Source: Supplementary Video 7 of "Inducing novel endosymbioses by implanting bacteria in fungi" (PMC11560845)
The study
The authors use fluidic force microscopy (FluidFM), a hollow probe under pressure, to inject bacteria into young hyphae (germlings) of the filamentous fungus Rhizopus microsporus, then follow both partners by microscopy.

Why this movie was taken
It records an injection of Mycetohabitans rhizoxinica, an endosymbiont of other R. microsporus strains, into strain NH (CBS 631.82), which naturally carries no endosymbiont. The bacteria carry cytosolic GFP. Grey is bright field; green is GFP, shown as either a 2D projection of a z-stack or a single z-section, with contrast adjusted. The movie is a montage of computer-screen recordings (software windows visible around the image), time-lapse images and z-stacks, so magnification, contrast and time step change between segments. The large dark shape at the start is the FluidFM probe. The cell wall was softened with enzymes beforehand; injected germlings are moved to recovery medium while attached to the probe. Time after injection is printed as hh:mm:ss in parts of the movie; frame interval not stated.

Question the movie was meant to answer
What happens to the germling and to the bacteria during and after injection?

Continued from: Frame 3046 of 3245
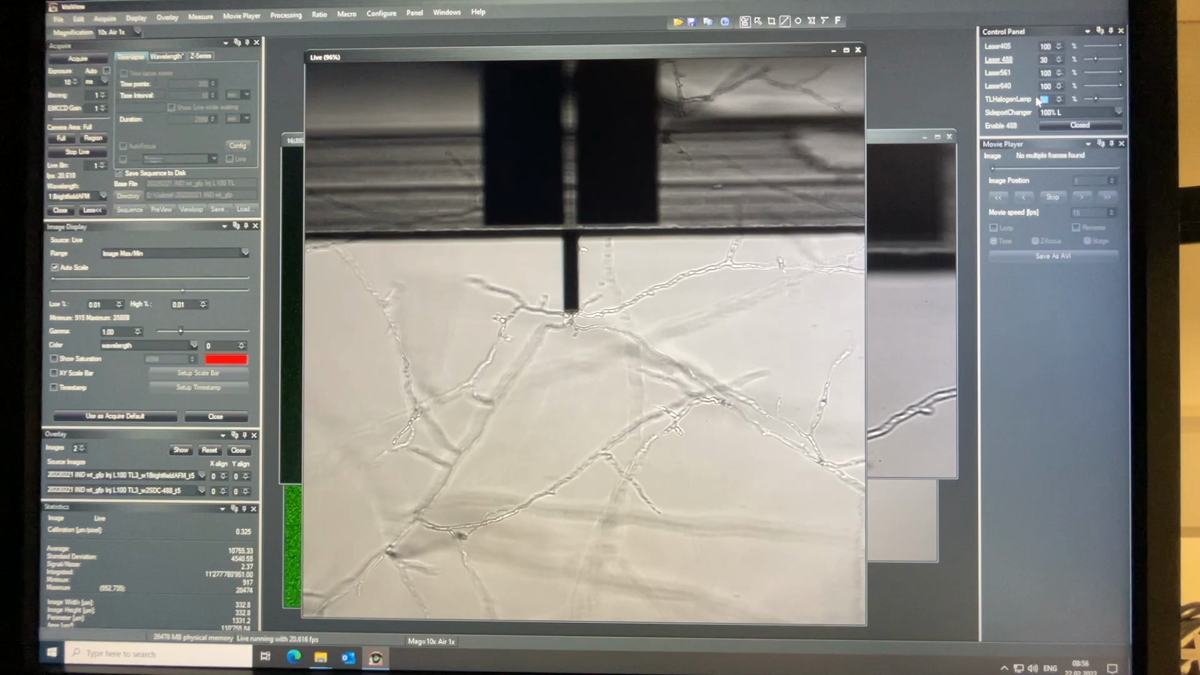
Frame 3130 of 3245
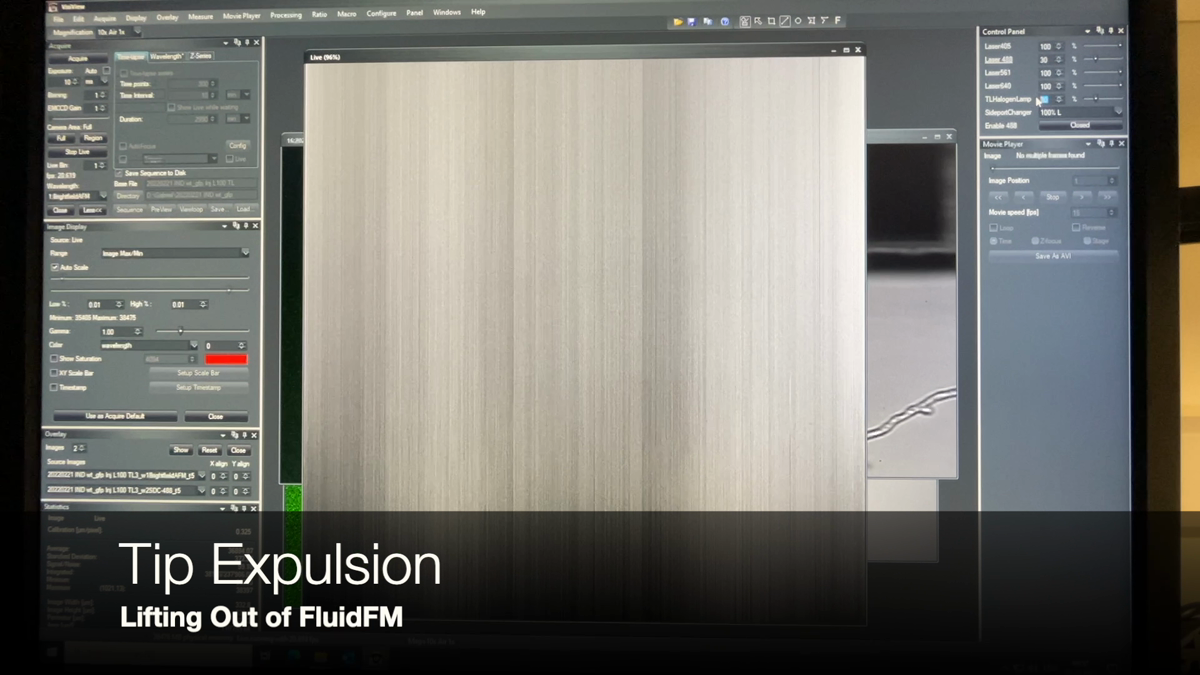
The mycelium is now being tested mechanically rather than growing: the caption announces tip expulsion and lifting out of the FluidFM, so hyphae that have anchored around the probe should feel drag, and capillary forces as it leaves the liquid. After a brief blur, the hyphae return sharp, with a forking node and side branches much like one seen earlier on the right of the network but shifted relative to the view. If it is the same node, that part of the network stayed connected, and its walls show no obvious tearing or collapse. Hyphae at other depths are blurred, so damage there could be missed.

The live view then holds no recognisable fungus, and the blank, grainy and striped images say nothing about its condition. Whether the mycelium left with the probe, came free or tore at the old injection site is not visible. Without GFP, any *M. rhizoxinica* inside cannot be followed.

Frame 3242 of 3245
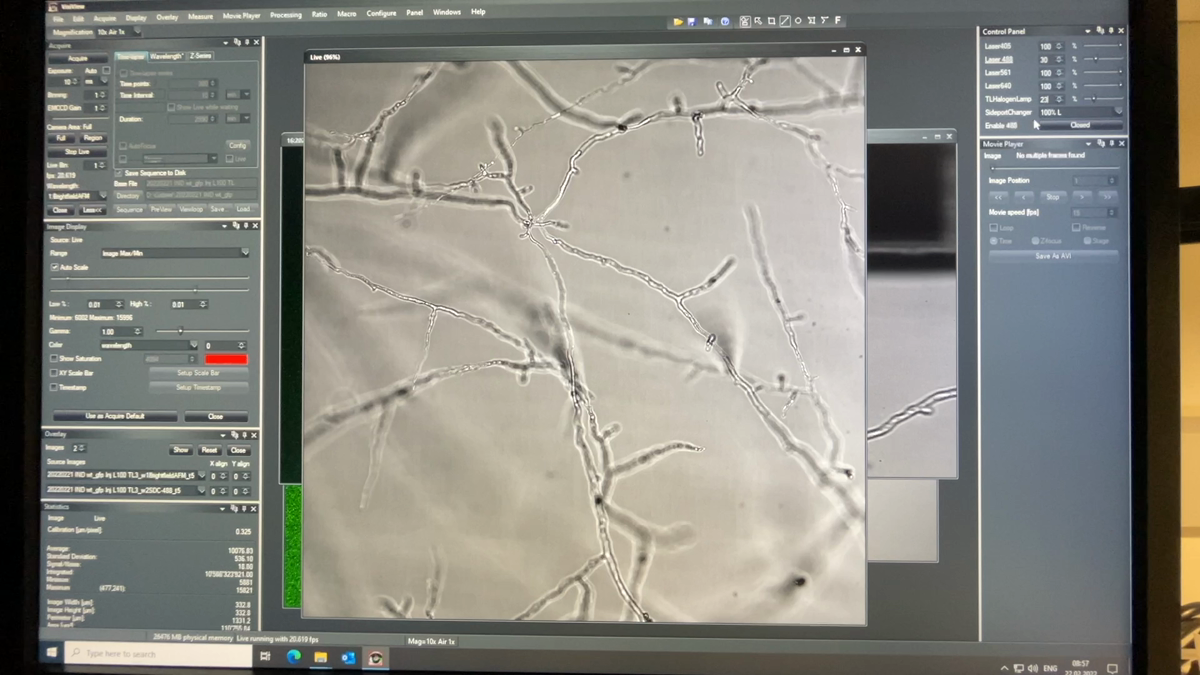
The mycelium has come off the probe and stayed in the dish, still connected at its old injection site. After the blank and striped images, the live view first holds only specks; then hyphae return at several depths, with no probe in view. By the end, several hyphae radiate from a small cluster that matches the former attachment site, turned by about 45°. The main hypha leaves it with the same fork and side arm at the same distance; the descending hypha, with its crossing bundle, and the short twiggy branch also reappear in their relative places. The network therefore floated free and rotated as a whole. This largely settles my last note's question: the fungus did not leave with the probe, and no obvious tear or leak marks the wound site.

The hyphae shift together as the view moves, so this is a survey rather than growth. Forks and stubs keep their arrangement, with continuous walls and no widespread collapse. Some thin hyphae look beaded, probably from vacuoles and patchy cytoplasm in older or stressed stretches, though shallow focus could contribute.

Without GFP, the *M. rhizoxinica* cells cannot be followed here. Together with the earlier views, the movie supports fungal survival, bacterial spread and probably limited division, but not stable symbiosis.

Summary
*Rhizopus* germlings grow at polarised tips, driven by turgor and vesicle supply, and share largely continuous cytoplasm. Injection stressed this system without visible collapse: probable vacuoles appeared near the probe and drifted back toward it, and the tube narrowed slightly in the first minutes before re-inflating. Three or four GFP-labelled *M. rhizoxinica* reached the tip under pressure, and two remained in the tube. A septum-like line crossed the tube from about 36 min. At 58 min, both bacteria were still inside after transfer, and a second line spanned the spore neck. The spore then swelled. A bulge at 2 h 18 min preceded a hypha about 55 µm long by 2 h 58 min, which grew to roughly 750 µm by 7 h 04 min. One bacterium travelled along it in both directions, lengthened, became two-lobed at 6 h 50 min and was two cells by 7 h 01 min. By 18 h, the fungus was a branching mycelium with sparse, scattered GFP spots. Later it came off the probe, still connected at the old injection site.

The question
The movie answers this largely. The germling survives and, after a lag, forms a mycelium (frames 1653, 2402, 2521 and 3242). Delivery of two bacteria is well supported, because the pair stays in the tube through refocusing and transfer (757, 1128, 1345). One then travels far along a hypha (1653–2066). Division is likely: the followed cell elongates, becomes two-lobed and separates into two cells that move apart (2066, 2234, 2402), although arrival of the second injected cell is not strictly excluded. At 18 h, four separate places carry a GFP spot (2521–3046), which fits the caption's "at least 4", unless a cell moved between exposures. One germling without an uninjected control cannot show whether injection or bacteria slowed growth, or that symbiosis is stable.

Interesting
1. A line crosses the injected tube from about 36 min, another spans the spore neck by 58 min, and later growth starts from new sites near the wound and spore. These could be wound septa enclosing a short damaged compartment, from which the bacterium-bearing hypha springs. Confidence is moderate for the first line, low for the second and for their function. Test with a chitin stain, a diffusing cytoplasmic dye and mock injections.

2. One bacterium repeatedly reverses, once by about 27 µm in 10 min, while its hypha keeps extending; later spots often lie at forks or stubs. The authors' companion recording in this strain shows bacteria moving both ways and faster than the bulk flow, so host motors are as likely as changing flow. Confidence is high for the reversals and low for trapping. Track bacteria with inert beads, and inhibit microtubule motors to separate active transport from flow.

3. Hyphal length increases far more than visible bacterial number, so the passengers may become diluted and miss many branches or spores. Confidence is moderate, since focal planes miss cells. Count bacteria in whole-volume scans, measure bacterial DNA against fungal DNA, and compare with a natural host strain.

